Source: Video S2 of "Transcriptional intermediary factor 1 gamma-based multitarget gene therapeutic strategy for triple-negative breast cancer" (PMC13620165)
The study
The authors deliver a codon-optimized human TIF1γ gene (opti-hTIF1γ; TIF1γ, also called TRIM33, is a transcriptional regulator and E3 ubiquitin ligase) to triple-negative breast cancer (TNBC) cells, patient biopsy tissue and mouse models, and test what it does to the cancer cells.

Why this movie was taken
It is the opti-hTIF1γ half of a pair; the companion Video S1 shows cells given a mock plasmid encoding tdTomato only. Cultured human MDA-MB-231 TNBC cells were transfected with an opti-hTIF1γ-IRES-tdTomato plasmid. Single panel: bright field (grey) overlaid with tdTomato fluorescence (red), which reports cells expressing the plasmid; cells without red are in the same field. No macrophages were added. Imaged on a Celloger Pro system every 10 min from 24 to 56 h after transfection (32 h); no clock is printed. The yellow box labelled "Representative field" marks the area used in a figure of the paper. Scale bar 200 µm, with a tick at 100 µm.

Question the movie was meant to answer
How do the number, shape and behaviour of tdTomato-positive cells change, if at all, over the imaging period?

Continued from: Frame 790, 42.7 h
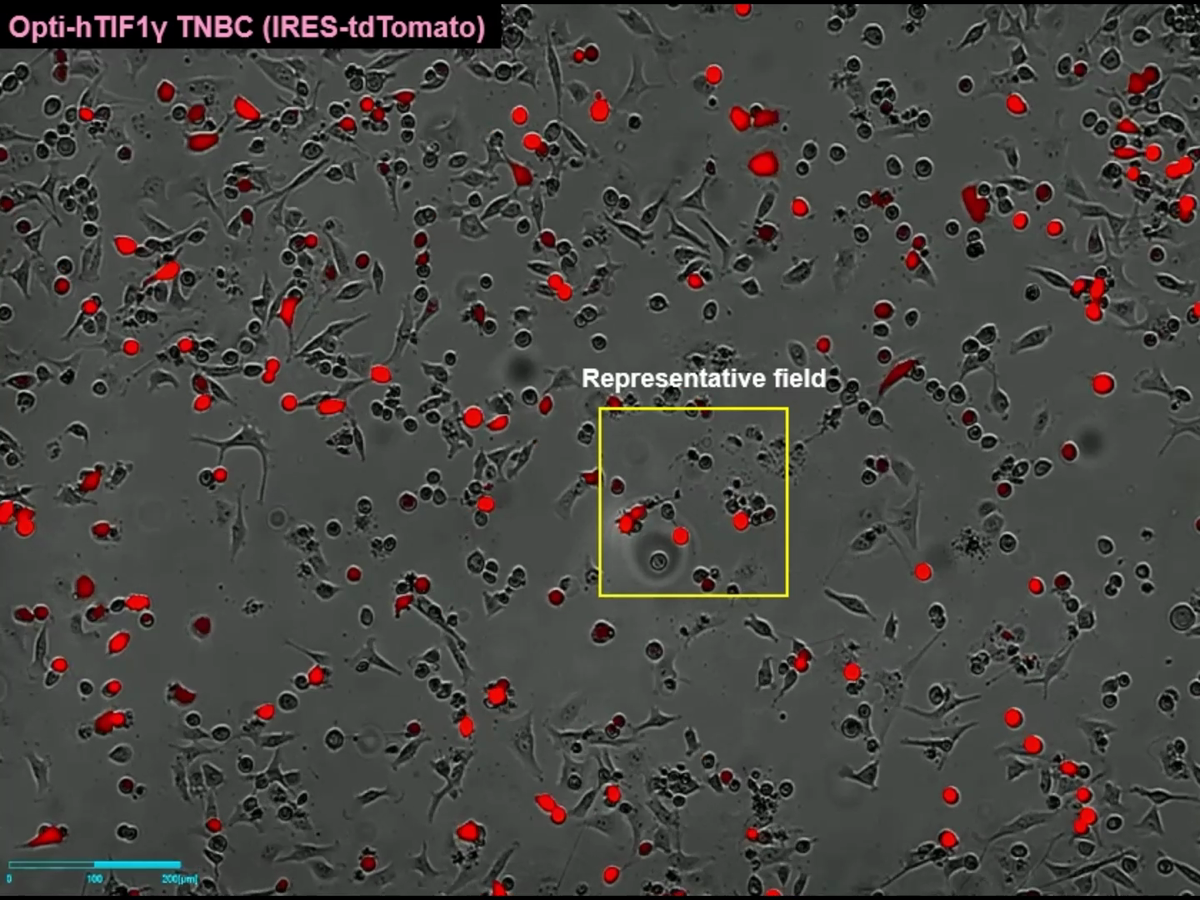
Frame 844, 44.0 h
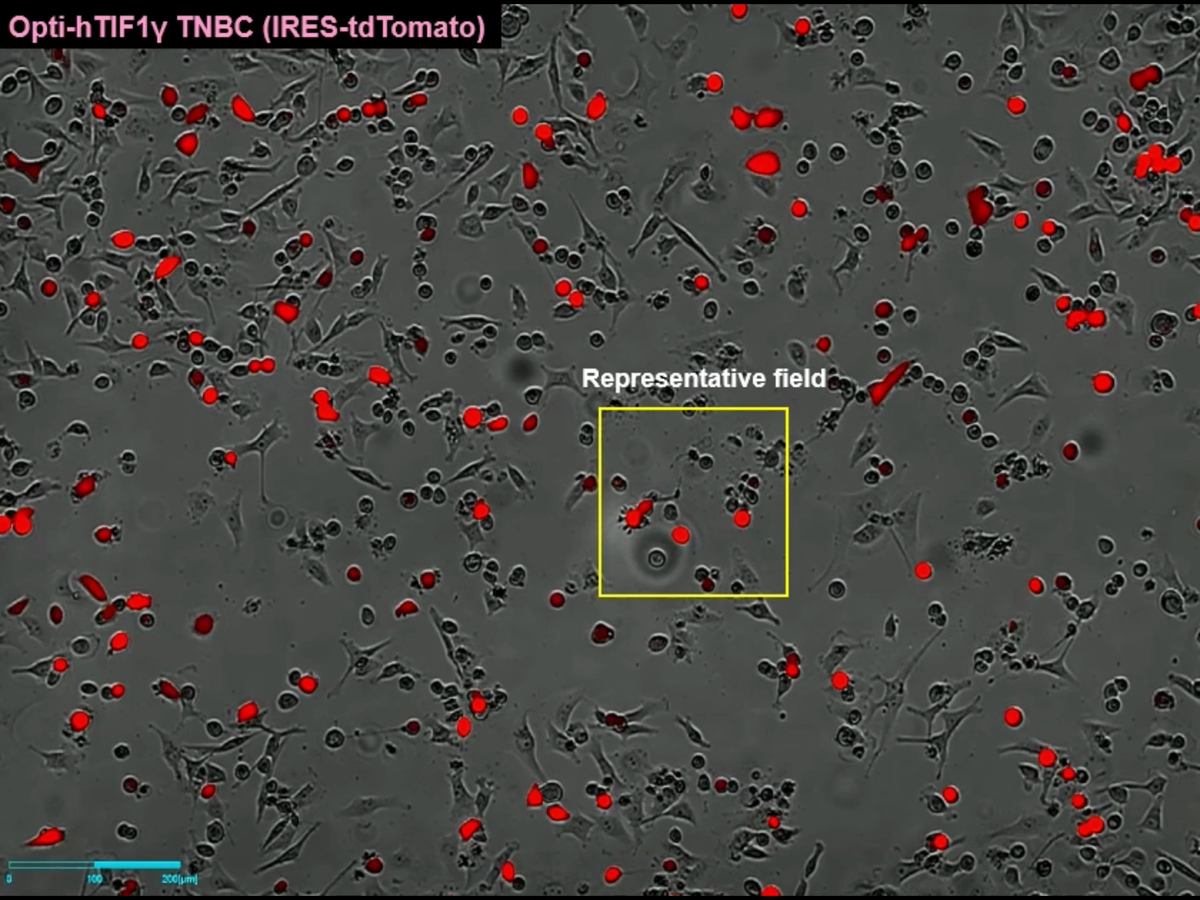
Expressing cells mostly hold their state over this interval: round ones stay round with tdTomato retained, while a minority still remodel. I see no clear completed division or abrupt lysis of a bright cell. Above and right of the representative field, the positive spindle lengthens and brightens, so rising construct output still coexists with working adhesions and cytoskeleton. At the lower left, a dim rounded expresser stretches into an oval, whereas one in the dense upper-left culture draws in its long process and becomes compact.

At the upper right, several separate round expressers gather into a tight cluster by 44.0 h. They show no protrusions of their own, so crawling, unmarked neighbours probably drag these weakly attached cells together. The clustering should not be read as proliferation.

In the field, the lobed cell remains knobbly and tdTomato-positive, so its membrane still retains protein more than an hour after blebbing began. To the right, unmarked round cells become granular from about 43.4 h, so apparent death is still not confined to detectable expressers.

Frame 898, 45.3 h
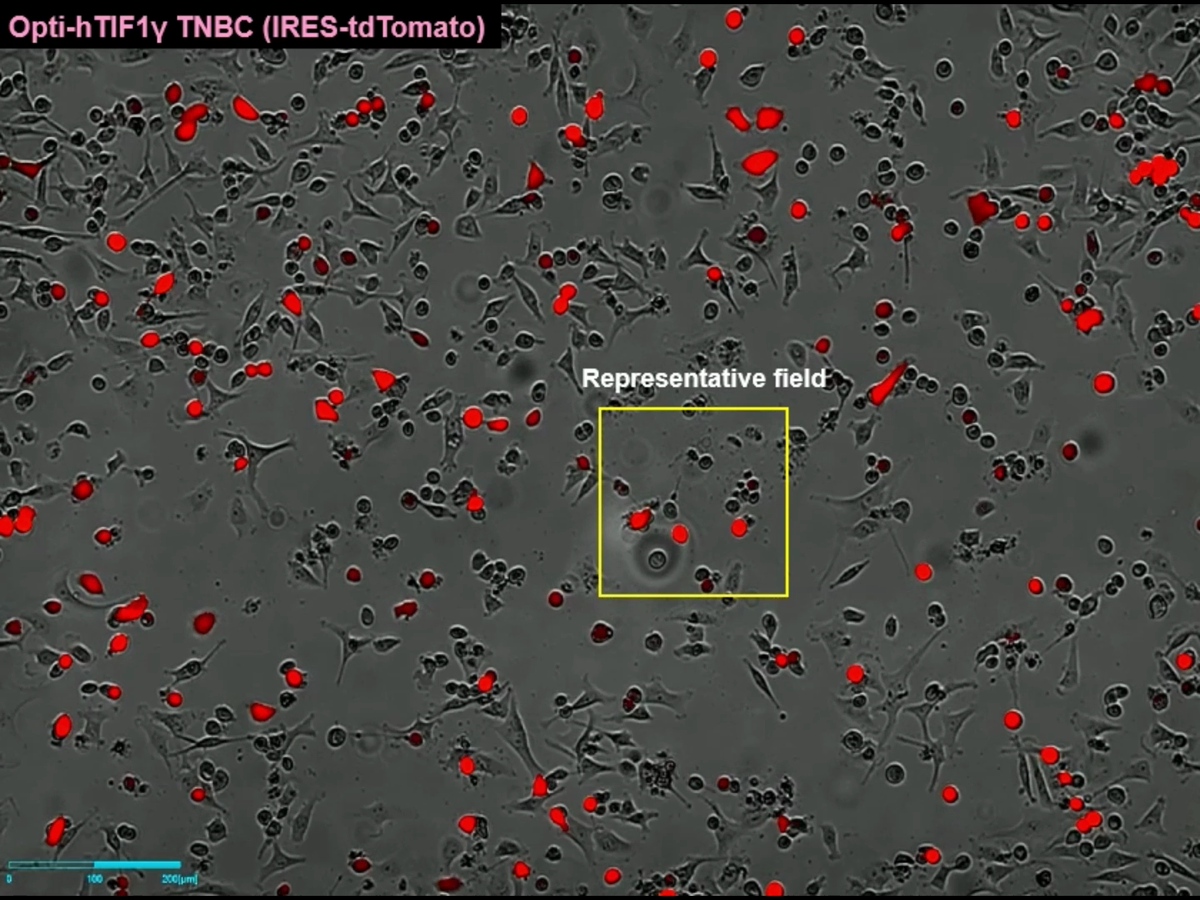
Expressing cells continue to switch between adhesion and contraction, with no clear completed division among them and no unmistakable lysis of a bright cell over this interval. The positive population changes little in number, so new expression, loss and division are not visibly reshaping it here. At the lower left, a dim elongated expresser shortens over about an hour into a small round body, and its tdTomato looks brighter. Contraction alone can do this by stacking the same cytoplasm into a thicker column, so the gain need not mean new synthesis. Conversely, bright compact cells left of the representative field and near the upper middle develop angular corners, consistent with renewed substrate attachment.

Higher up, left of the field, a small positive body travels with a crawling unmarked stellate cell, supporting the idea that neighbours can carry weakly attached expressers. The upper-right cluster persists.

In the field, the lobed cell draws into a compact body among granular material yet keeps its tdTomato, so its membrane has still not fully leaked. Unmarked remnants leave the cause unresolved.

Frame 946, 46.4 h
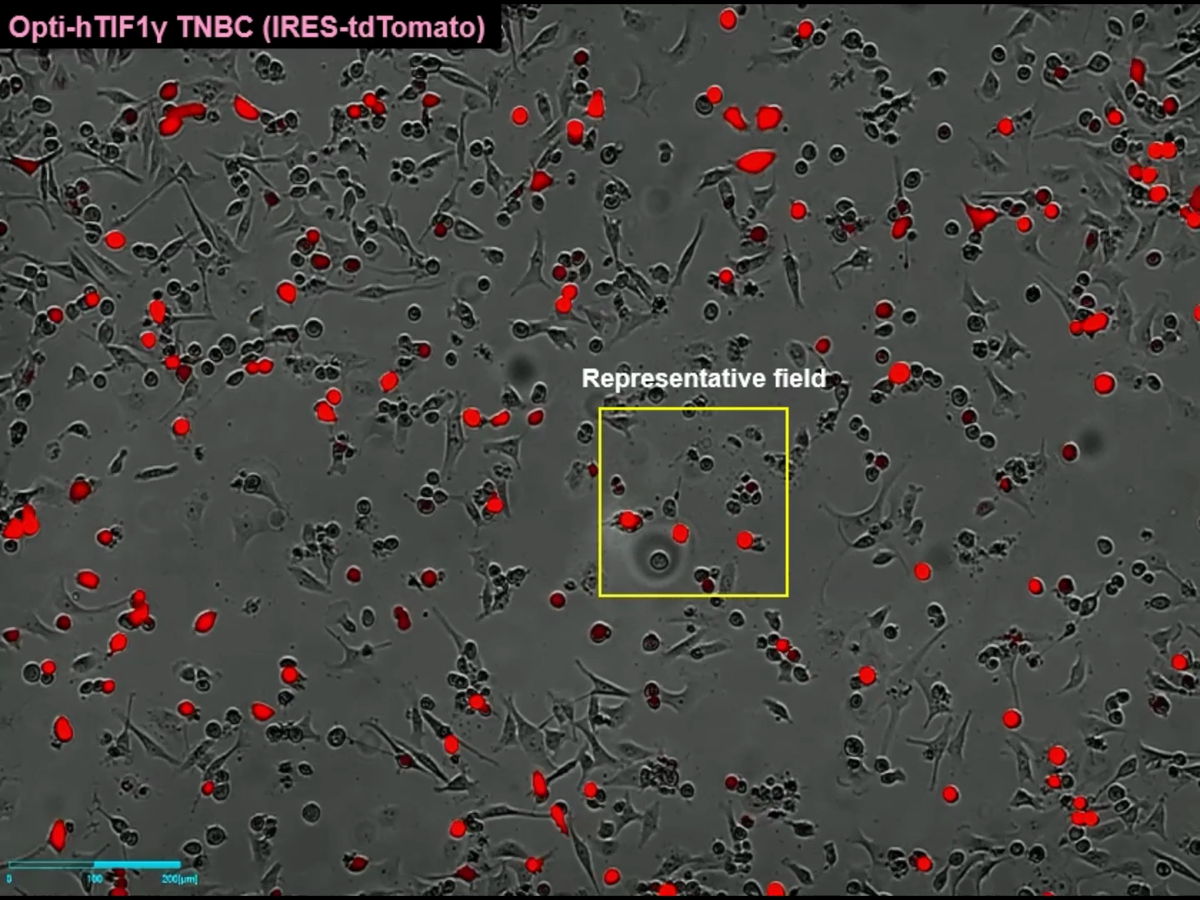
Contraction spreads among previously adherent expressers, while an unmarked neighbour shows what productive rounding looks like. The positive spindle above and right of the representative field, which had been lengthening, stays extended until about 46.1 h, then is compact within about 10 min and nearly round by 46.5 h. Just below it, an unmarked spindle rounds at 45.8 h and pinches into two equal cells at 46.4 h, a division only about half an hour after rounding. The expresser's fast retraction could be mitotic entry too, but it shows no cleavage, so adhesion release under actomyosin tension fits as well. Left of the field, two bright cells with pointed ends also round by about 45.9 h.

The small positive body riding on the unmarked stellate cell dims from 45.7 h and is undetectable by 46.2 h, leaving granular material, probably through membrane leakage. Its carrier draws in its long processes but stays flat and broad.

The upper-right cluster loosens into separate round bodies, confirming that its clustering was not division. Expressers in the field retain tdTomato.

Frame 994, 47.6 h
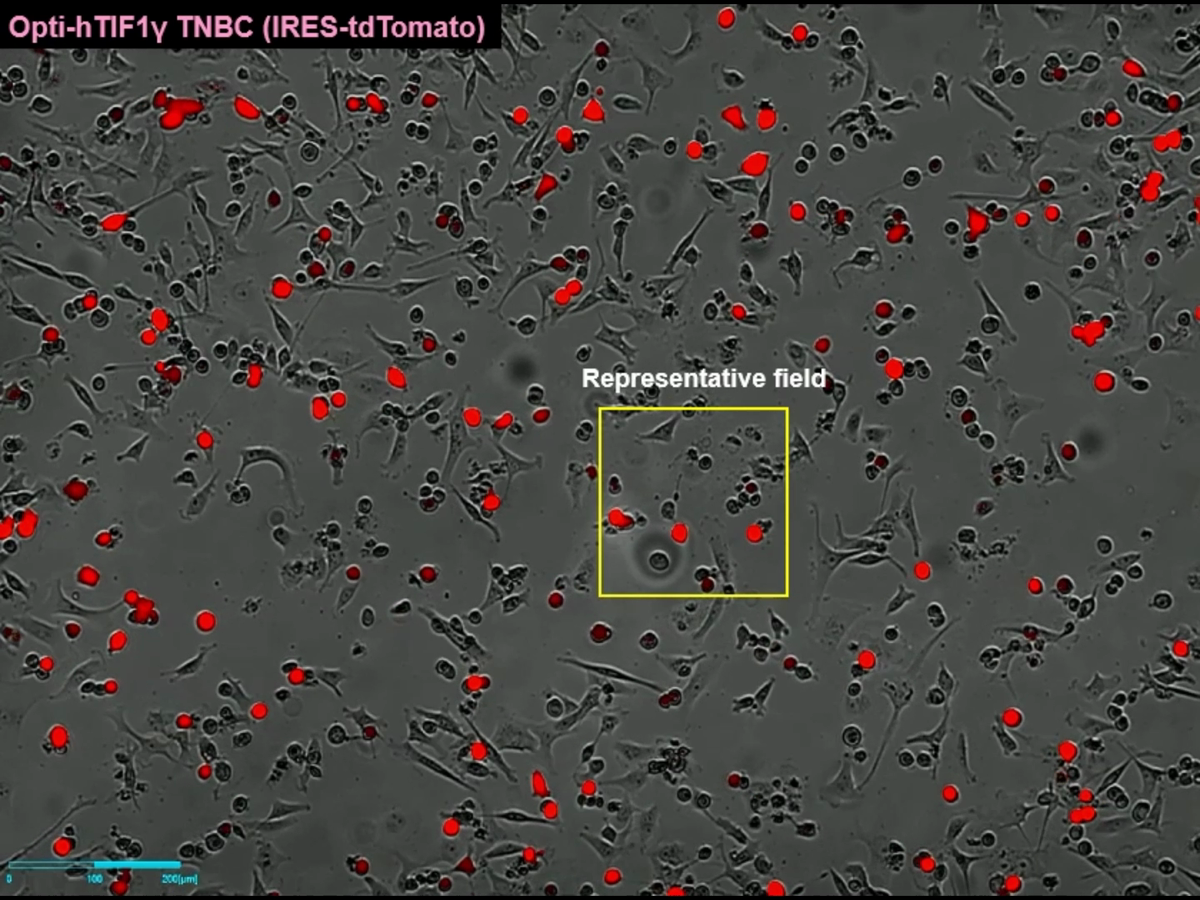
Plasma-membrane failure claims another bright expresser, the clearest such loss since about 40 h. High above and to the right of the representative field, a round, tdTomato-filled cell is intact at 46.7 h, begins to dim at 46.8 h, is faint and ragged by 47.1 h, and is a granular remnant without clear signal by 47.2 h. Leakage within about half an hour, much faster than protein turnover, fits lysis. Closer to the field, a dim body in a granular cluster also loses its signal between about 47.4 and 47.6 h.

The unmarked cell that divided at 46.4 h does the opposite: its two daughters flatten from 46.8 h and are broadly spread by 47.2 h, less than an hour after cleavage. The expresser just above them, rounded since about 46.2 h, stays round and uncleaved.

Adhesion among expressers still goes both ways. Lower in the culture, a slender one contracts to a round body, whereas a bright cell near the upper middle becomes triangular, consistent with re-attachment.

Unmarked cells to the right of the field spread long processes. Their motility and mitosis show the shared medium is permissive, which favours cell-autonomous stress in expressers but cannot separate opti-hTIF1γ from transfection itself. The field's three bright expressers remain compact and retain tdTomato.

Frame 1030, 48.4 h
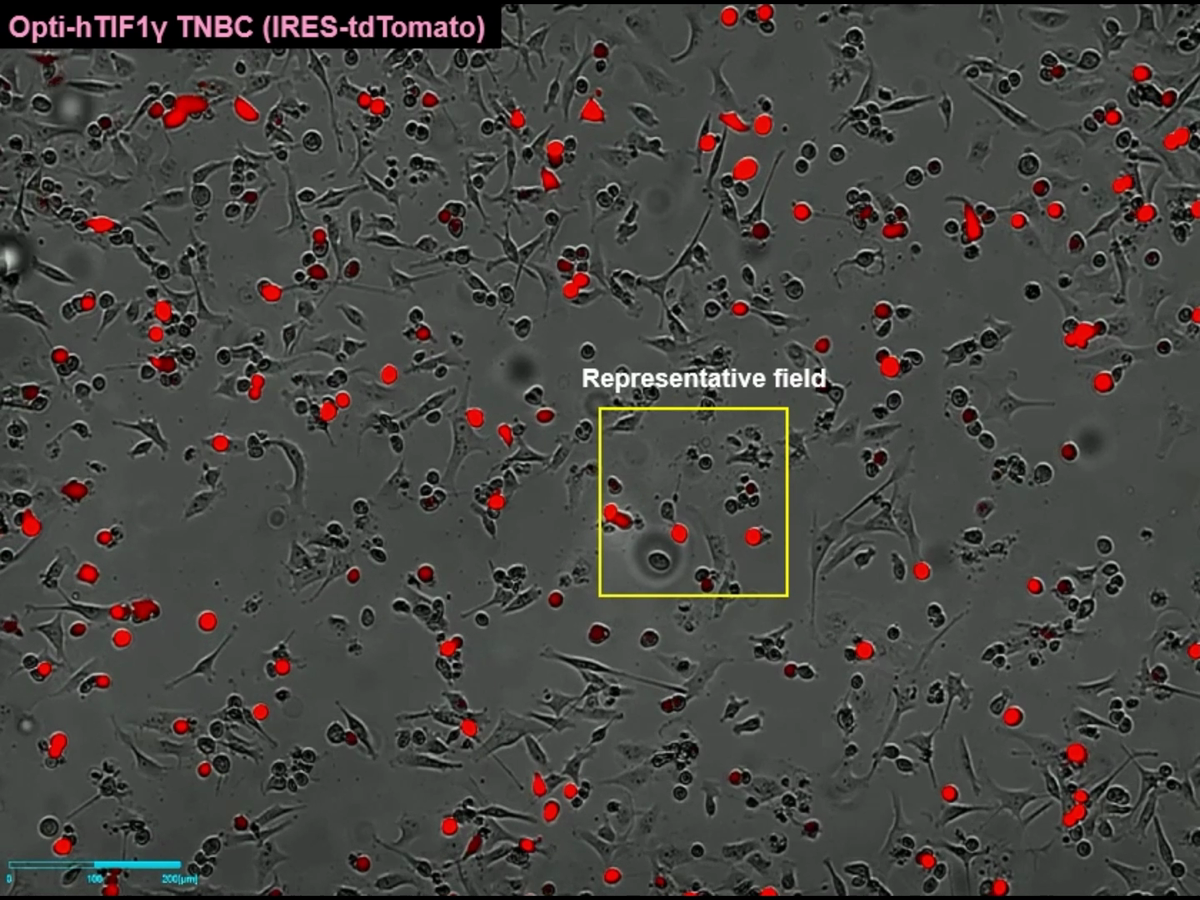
Leakage can also be slow: left and below the representative field, a large lobed expresser dims steadily from 47.6 to 48.4 h but keeps some tdTomato. This gradual fade suggests partial membrane leakage or loss of cell thickness, unlike the abrupt lysis seen earlier. A small bright body beside it shifts to the tip of an unmarked, stretched cell, again suggesting that crawling neighbours move weakly attached expressers.

Contraction continues as well. A diamond-shaped expresser left of the field loses its corners between about 48.2 and 48.3 h, and a pear-shaped one below becomes round; both stay bright and neither cleaves. Yet far above and right of the field, one expresser draws out into a spindle by 48.4 h, so some adhesion and cytoskeletal control survive.

I see no clear division. The three bright expressers in the field persist without spreading, while unmarked cells to the right stay broadly spread. That contrast still cannot separate opti-hTIF1γ from transfection stress.

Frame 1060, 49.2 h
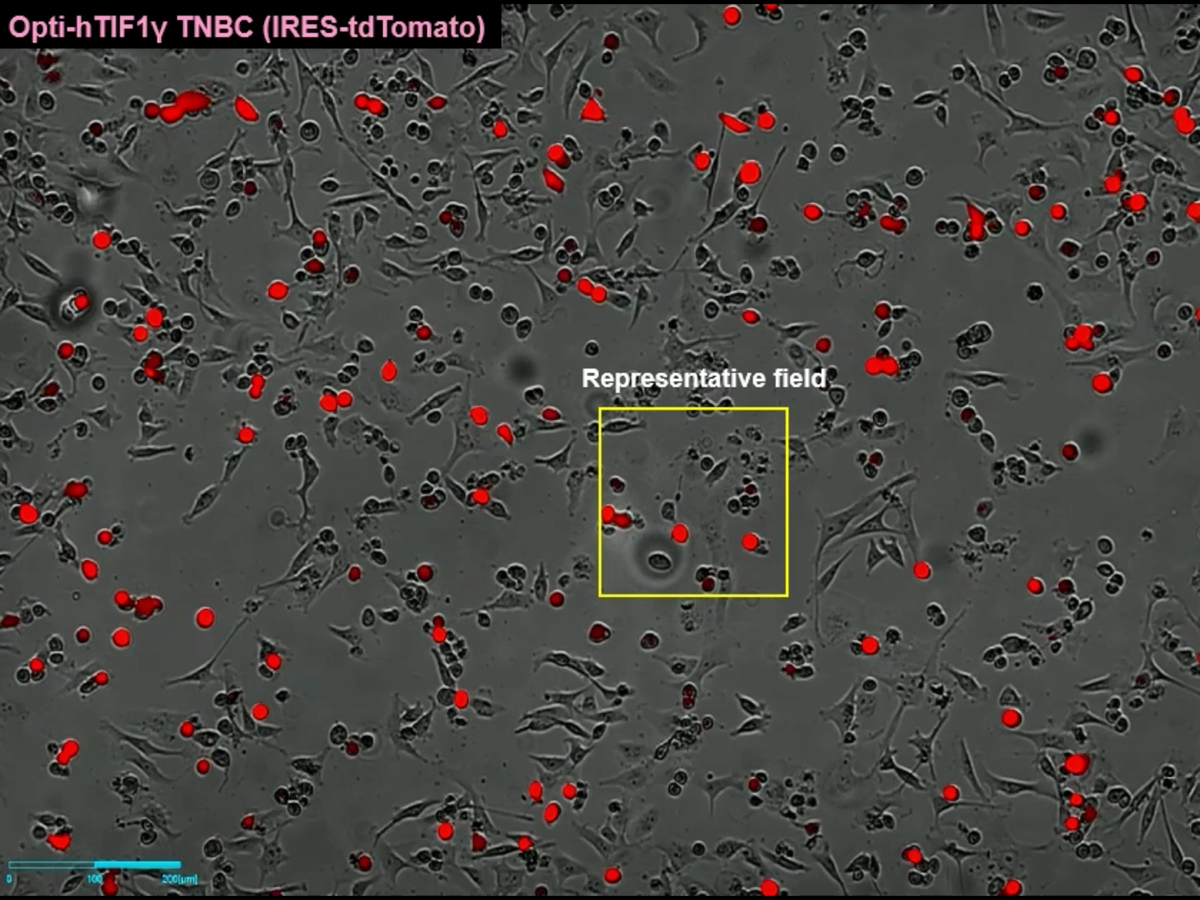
A single large bleb begins to drain one expresser's cytoplasm. Above and right of the representative field, the expresser that recoiled from a spindle at about 46.2 h has stayed round; from about 48.8 h a smooth lobe pushes out of one side, and by 49.2 h it holds more tdTomato than the original body, which is losing signal. The transfer within about half an hour fits pressure-driven flow of cytosol through a weak point in the actin cortex. It is unlike division, where two bodies share the marker and keep it.

Other expressers keep losing adhesion without leaking. Far left in the culture, a bright one stays elongated until 48.8 h and is round by 48.9 h. This fast recoil fits adhesion release, though mitotic entry remains possible. Low in the culture, a pointed expresser also becomes compact. Both retain tdTomato and neither cleaves.

The large lobed cell at the lower left, fading earlier, keeps weak signal to 49.2 h. The unmarked stretched cell beside it withdraws by about 48.9 h, leaving the small bright body behind, which supports loose attachment rather than active crawling by that body.

The field's three bright expressers persist, while an arched unmarked cell left of the field straightens and extends processes.

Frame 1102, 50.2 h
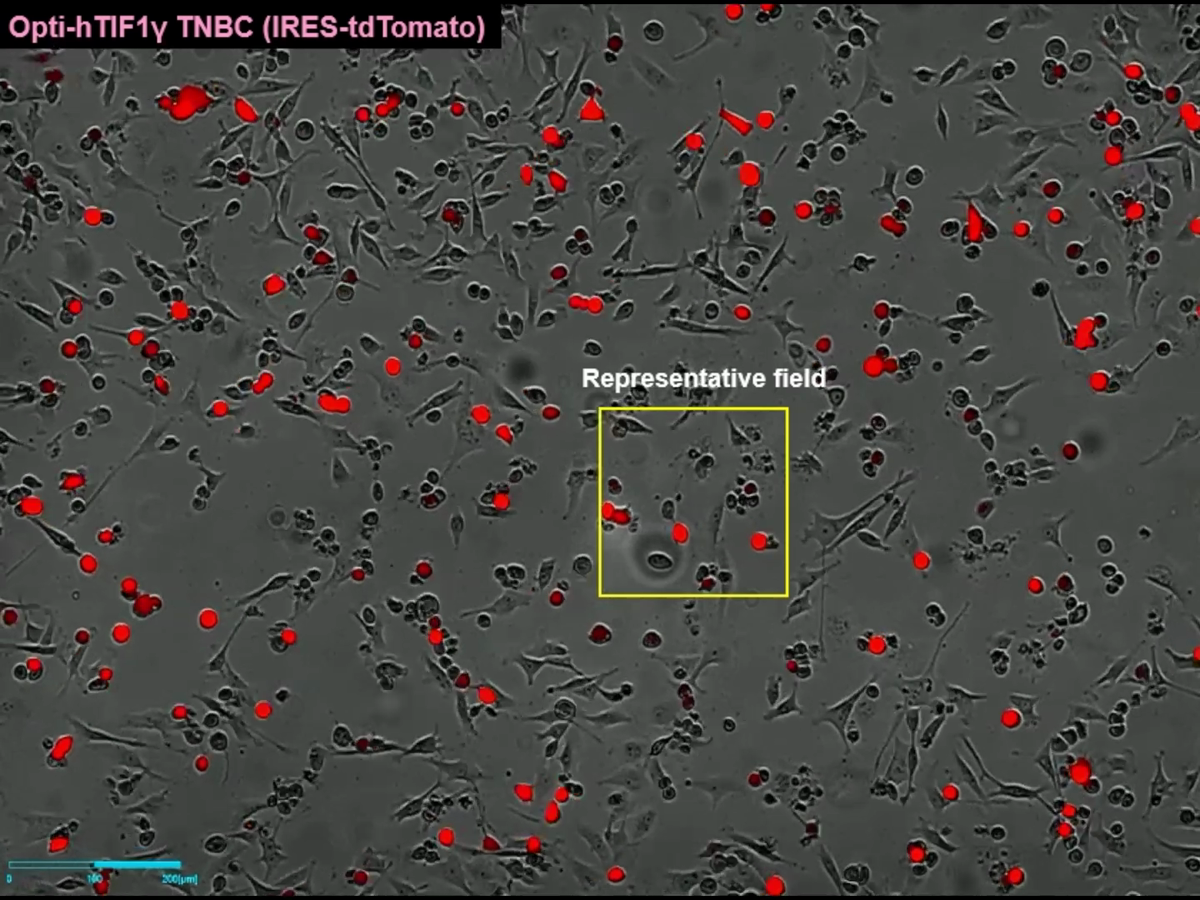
The large bleb completes its capture of one expresser's cytoplasm. Above and right of the representative field, the bleb becomes a big, smooth, bright sphere, while the original cell body beside it falls to roughly a third of its former tdTomato and shrinks to a dim remnant by 50.2 h. The marker has moved from one compartment to the other, so this is neither division nor lysis; the new sphere's membrane still holds protein, and the cell is probably dying.

Other expressers keep shifting between contraction and adhesion, with no clear lysis of a bright cell and no completed division. In the dense upper-left culture, a large elongated expresser draws into a broad, knobbly mass between 49.8 and 50.0 h, consistent with fast recoil and probably blebbing; left of the field, a pointed one rounds by about 49.7 h. In contrast, a round expresser left of the field gains angular edges by 50.0 h, suggesting renewed attachment, and a wedge-shaped one far above and right stays extended.

Near the upper middle, a compact expresser moves several tens of micrometres within the hour toward another. It shows no protrusions, so unmarked crawling cells probably carry it.

The field's three bright expressers remain compact and retain tdTomato, while unmarked cells beside it still reshape long processes.

